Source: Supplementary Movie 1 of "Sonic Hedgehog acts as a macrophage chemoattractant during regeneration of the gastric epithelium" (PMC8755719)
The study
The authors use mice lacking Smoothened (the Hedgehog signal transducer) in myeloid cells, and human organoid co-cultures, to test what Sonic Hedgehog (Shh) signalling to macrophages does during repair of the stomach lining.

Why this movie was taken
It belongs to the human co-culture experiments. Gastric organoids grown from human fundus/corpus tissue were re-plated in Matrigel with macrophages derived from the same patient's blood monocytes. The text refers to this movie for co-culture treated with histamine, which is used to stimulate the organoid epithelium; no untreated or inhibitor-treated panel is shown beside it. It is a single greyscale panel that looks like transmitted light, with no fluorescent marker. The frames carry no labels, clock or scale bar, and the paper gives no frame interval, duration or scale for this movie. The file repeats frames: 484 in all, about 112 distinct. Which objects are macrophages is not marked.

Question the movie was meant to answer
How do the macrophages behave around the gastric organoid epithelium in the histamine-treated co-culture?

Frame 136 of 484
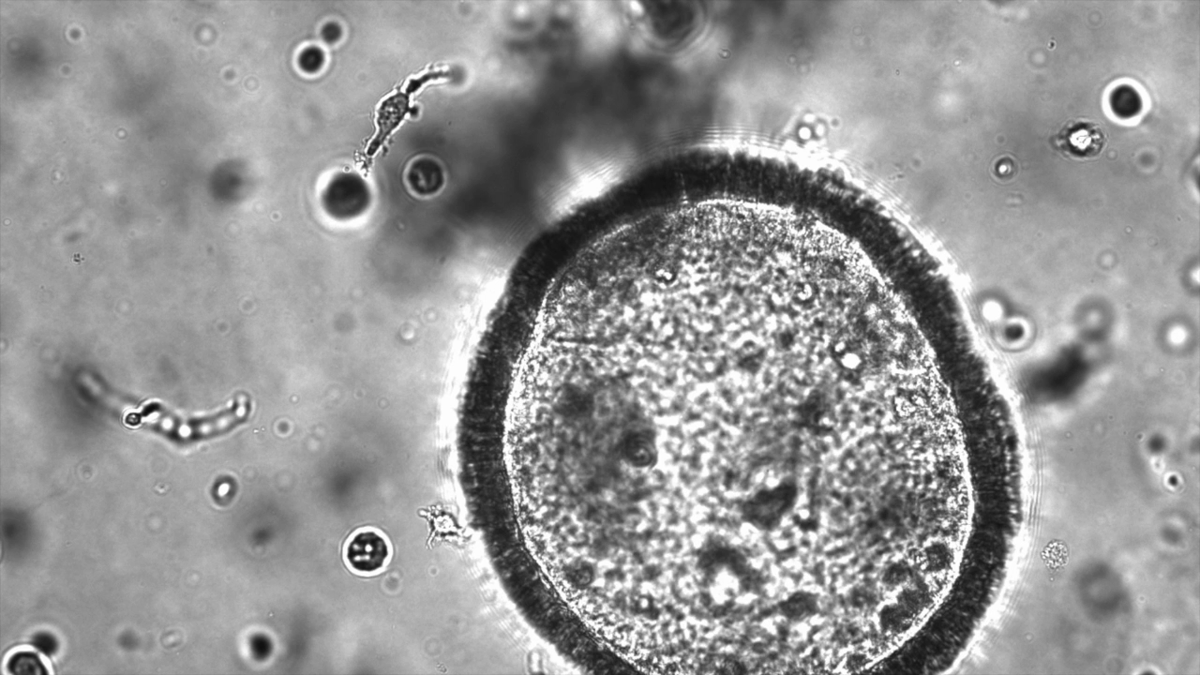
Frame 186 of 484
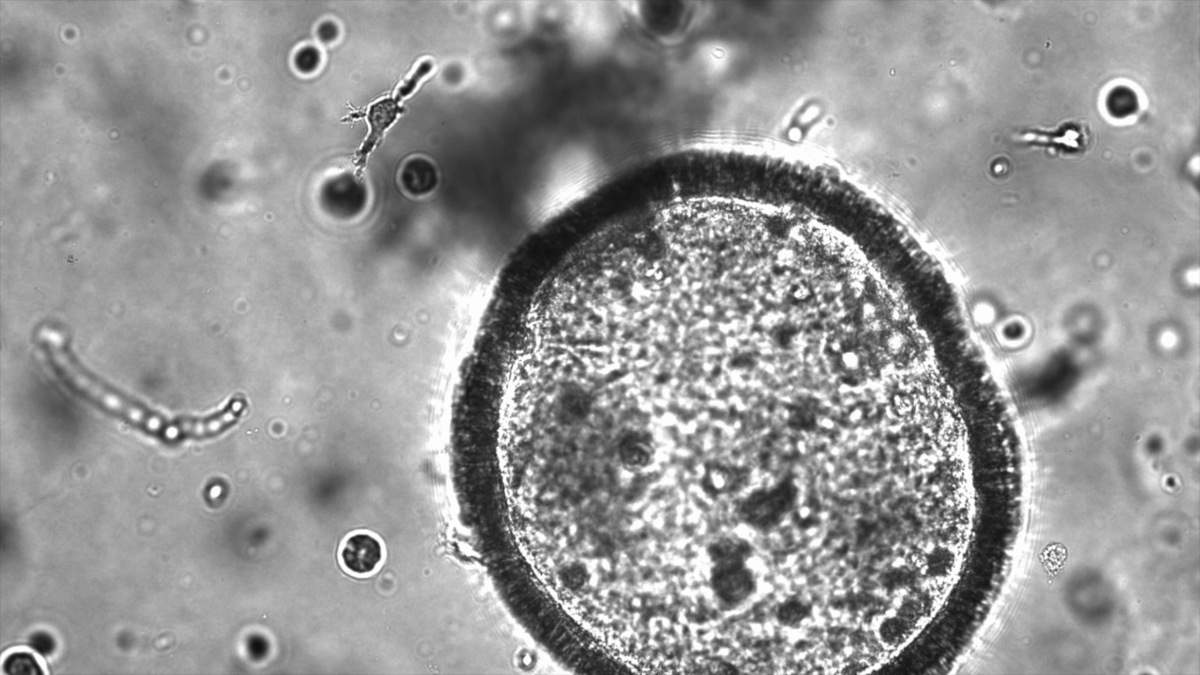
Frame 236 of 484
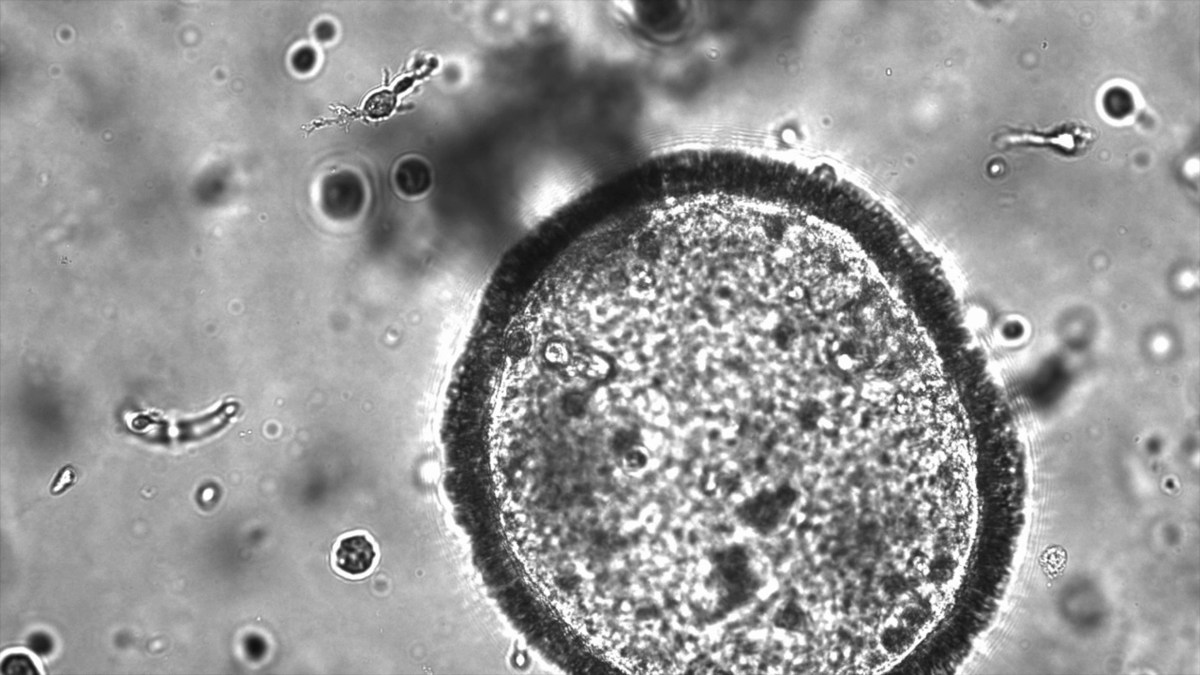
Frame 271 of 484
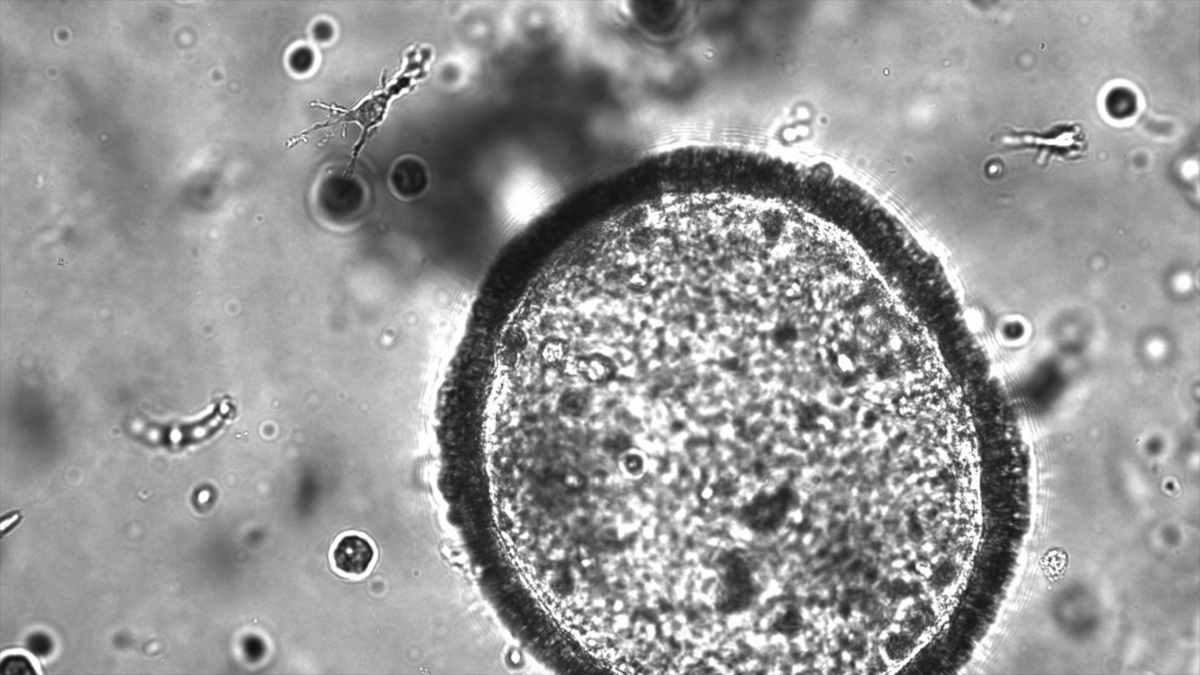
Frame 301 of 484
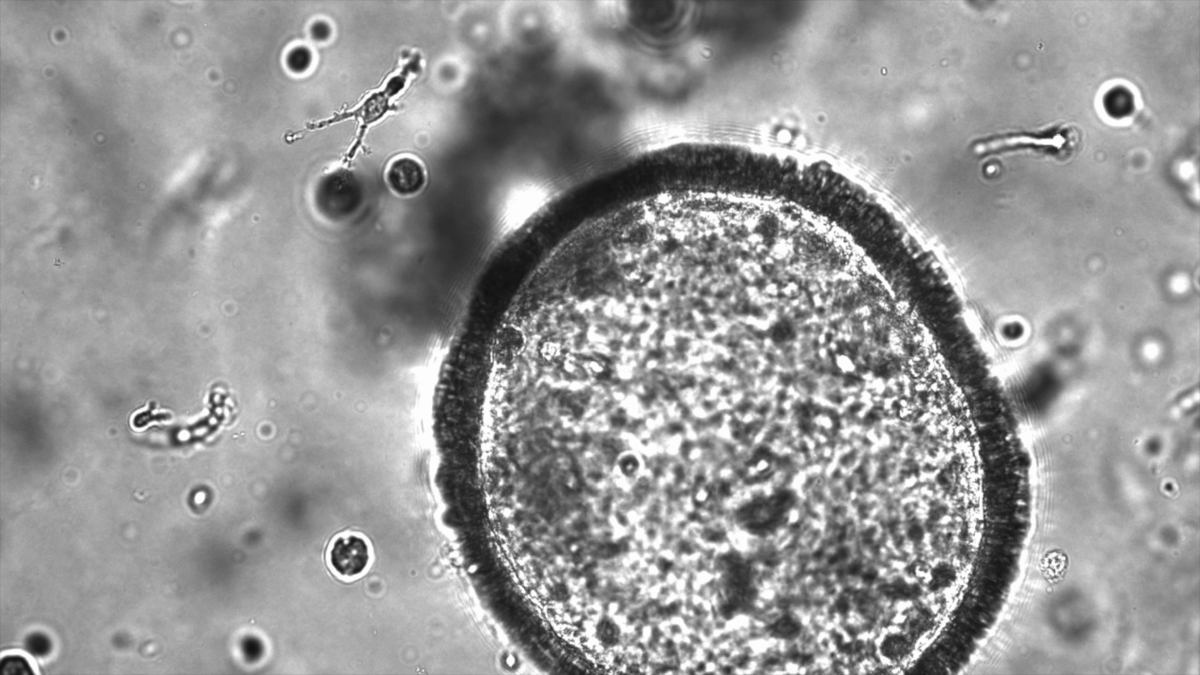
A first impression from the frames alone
The mid-left 'cell' may be a hollow gel channel or an enclosing cell that small motile cells occupy and leave. Seen: small bodies appear and disappear along this structure. At about 426-467 a dark compact body sits inside the bright outline of the organoid-facing arm, apparently within it rather than beside it. Around 398-412 and at 481 the arm is empty, and the bent, beaded outline keeps nearly the same shape and place. Inference: this could be a tunnel dug in Matrigel, or reversible cell-in-cell residence, instead of a neighbour being visited. Known: macrophages can open paths in dense matrix. The reshaping of the arm at about 301-371 favours a living cell, so the two ideas compete. A tunnel would explain the shared route without any attractant.

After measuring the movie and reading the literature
Small cells crawl beside, not inside, their neighbour
In this one movie, the beaded 'tube' beside the stomach organoid is a living, reshaping cell, and the dark bodies that seem to sit inside it are most likely small motile cells lying along its side, which come and go repeatedly by the same narrow lane.

The first reader asked whether the beaded object left of the organoid is a hollow channel or a cell that houses smaller ones. The decisive tests, optical sections with membrane dye and labelled gel, do not exist. What follows is one beaded cell in one unlabelled movie, viewed at essentially every distinct image (about 97).

The coming and going is real. Small elongated cells arrive, round up against the object, stay for several images and leave. It is free of them at 183-218, 273-293, 388-408 and 483.

The inside reading is unlikely. Near the bend of the organoid-facing arm, the outline reaches further left in 12 of 12 occupied images than in any of 6 empty ones, while the right edge stays put. The margin is narrow close to the bend and clearer further up; total width alone overlaps. The arm's own strand can be followed beside the body. Sampled bodies are dark-cored beside the beaded cell (9 of 9) and bright-cored on the approach (8 of 8 by hand; 31 of 35 automatically), while the beaded cell is bright-cored (7 of 8). That suggests a different depth, an inference. An automatic version beside the cell separated poorly, with 11 of 19 empty images also positive at one threshold, so I lean on the outline. A visitor partly sunk in a groove remains possible, especially at 458-471 where the two overlap.

The channel reading fails more clearly. The left arm measured about 154-171 pixels at 183-213 and 46-49 at 278-293, with no visitor there. The other arm blebs, forks and swings upright. Fig. 6D shows the same object, more sharply, as a ruffled cell. Its outline is stable only after about 388.

What survives is the shared route. Visitors use one diagonal lane, roughly seven times inward and nine outward by eye, with at least two cells. In cell-free images a faint line on the lane beats random windows in 7 of 7 groups from frame 278, but in none of 4 before 210. It may be a worn track, residue or a retraction fibre; whether it guides the cells is untested, and attraction to the beaded cell is a live alternative. The nearest published behaviour I opened is footprint-guided walking of epithelial cells (PMC8257581); tunnelling by myeloid cells in Matrigel is also known (PMC3578809).

The paper cites the movie only as migration toward epithelium; its arrows omit these cells, and Fig. 7 and the supplements show no images of them. Verdict: visiting confirmed, enclosure probably an overlap effect, and a modest new case of cells retracing a path.

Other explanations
1. Hollow channel in the gel (0.03). For: tubular look, fixed place after 388; CX3CR1+ marrow cells form lumened tubes in Matrigel (PMC3578809). Against: retraction, forking and blebbing while empty; visitors run along its upper-left margin.
2. Reversible cell-in-cell residence, or a visitor sunk in a groove (0.13 together, mostly the groove). For: at 463-471 the visitor's rim merges with the arm outline; polarity evidence is not decisive. Against: left-only extension in 12/12 images; the arm strand continues beside the body.
3. Visitors are parts of the beaded cell (0.02). Against: whole bodies travel off to the frame edge.
4. The shared lane reflects attraction to the beaded cell, not a track. For: inbound visitors end on that cell; no line above background before 210. Against: retraced both ways; line present in 7/7 later groups. Both may act; the movie cannot separate them.
5. The line is residue or a retraction fibre, not an open tunnel: not excluded.

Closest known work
Nearest, PMC8257581 (opened): MDCK and Caco2, and more weakly RPE1, cells on micropatterned tracks leave long-lived footprints and are biased to visited ground; MDCK cells bounce within it and slowly extend it. Same: one route retraced, furthest reach moving on with time. Left as new: only that unlabelled, presumed myeloid cells in a 3D gel share such a route; one lane, one movie, and a neighbour that may attract them.
PMC3578809 (opened): CX3CR1+ mouse marrow cells tunnel and form lumened tubes in Matrigel over 5 days. Same: matrix and lineage. Differs: no live shuttling or lane re-use in the passages read.
PMC4594015 (opened): human macrophages use podosome- and protease-linked mesenchymal migration in dense 3D matrix; a possible path-making mechanism, no shared lane in passages read.
PMC12716403 (listing only): cancer cells build microchannel networks in matrix.
No reversible macrophage-in-cell report in organoid co-culture appeared in one search.

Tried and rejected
Against my reading: the automatic bright-rim test beside the beaded cell gave 11/19 false positives in empty images at 0.4. The lane line failed in all 4 groups before 210 under the fixed-angle random-window test, though the first, angle-searching test had passed 2 of the 4. Arm width alone does not separate occupied from empty images; only the left limit does, narrowly at 22 px (-22 v -21). My first summary of the widths (49-57 v 33-38 px) was too favourable and is corrected.
Methods dropped: two drift trackers slipped, so the oval debris was used (drift about 52 px left, 38 px down; objects do not all move equally); backward node tracking jumped between beads. Left-arm lengths in a check are threshold-based, may join debris, and the 218 and 273 values (74, 73 px) are intermediate. Visitor identity across the frame edge, speed and real time cannot be given.

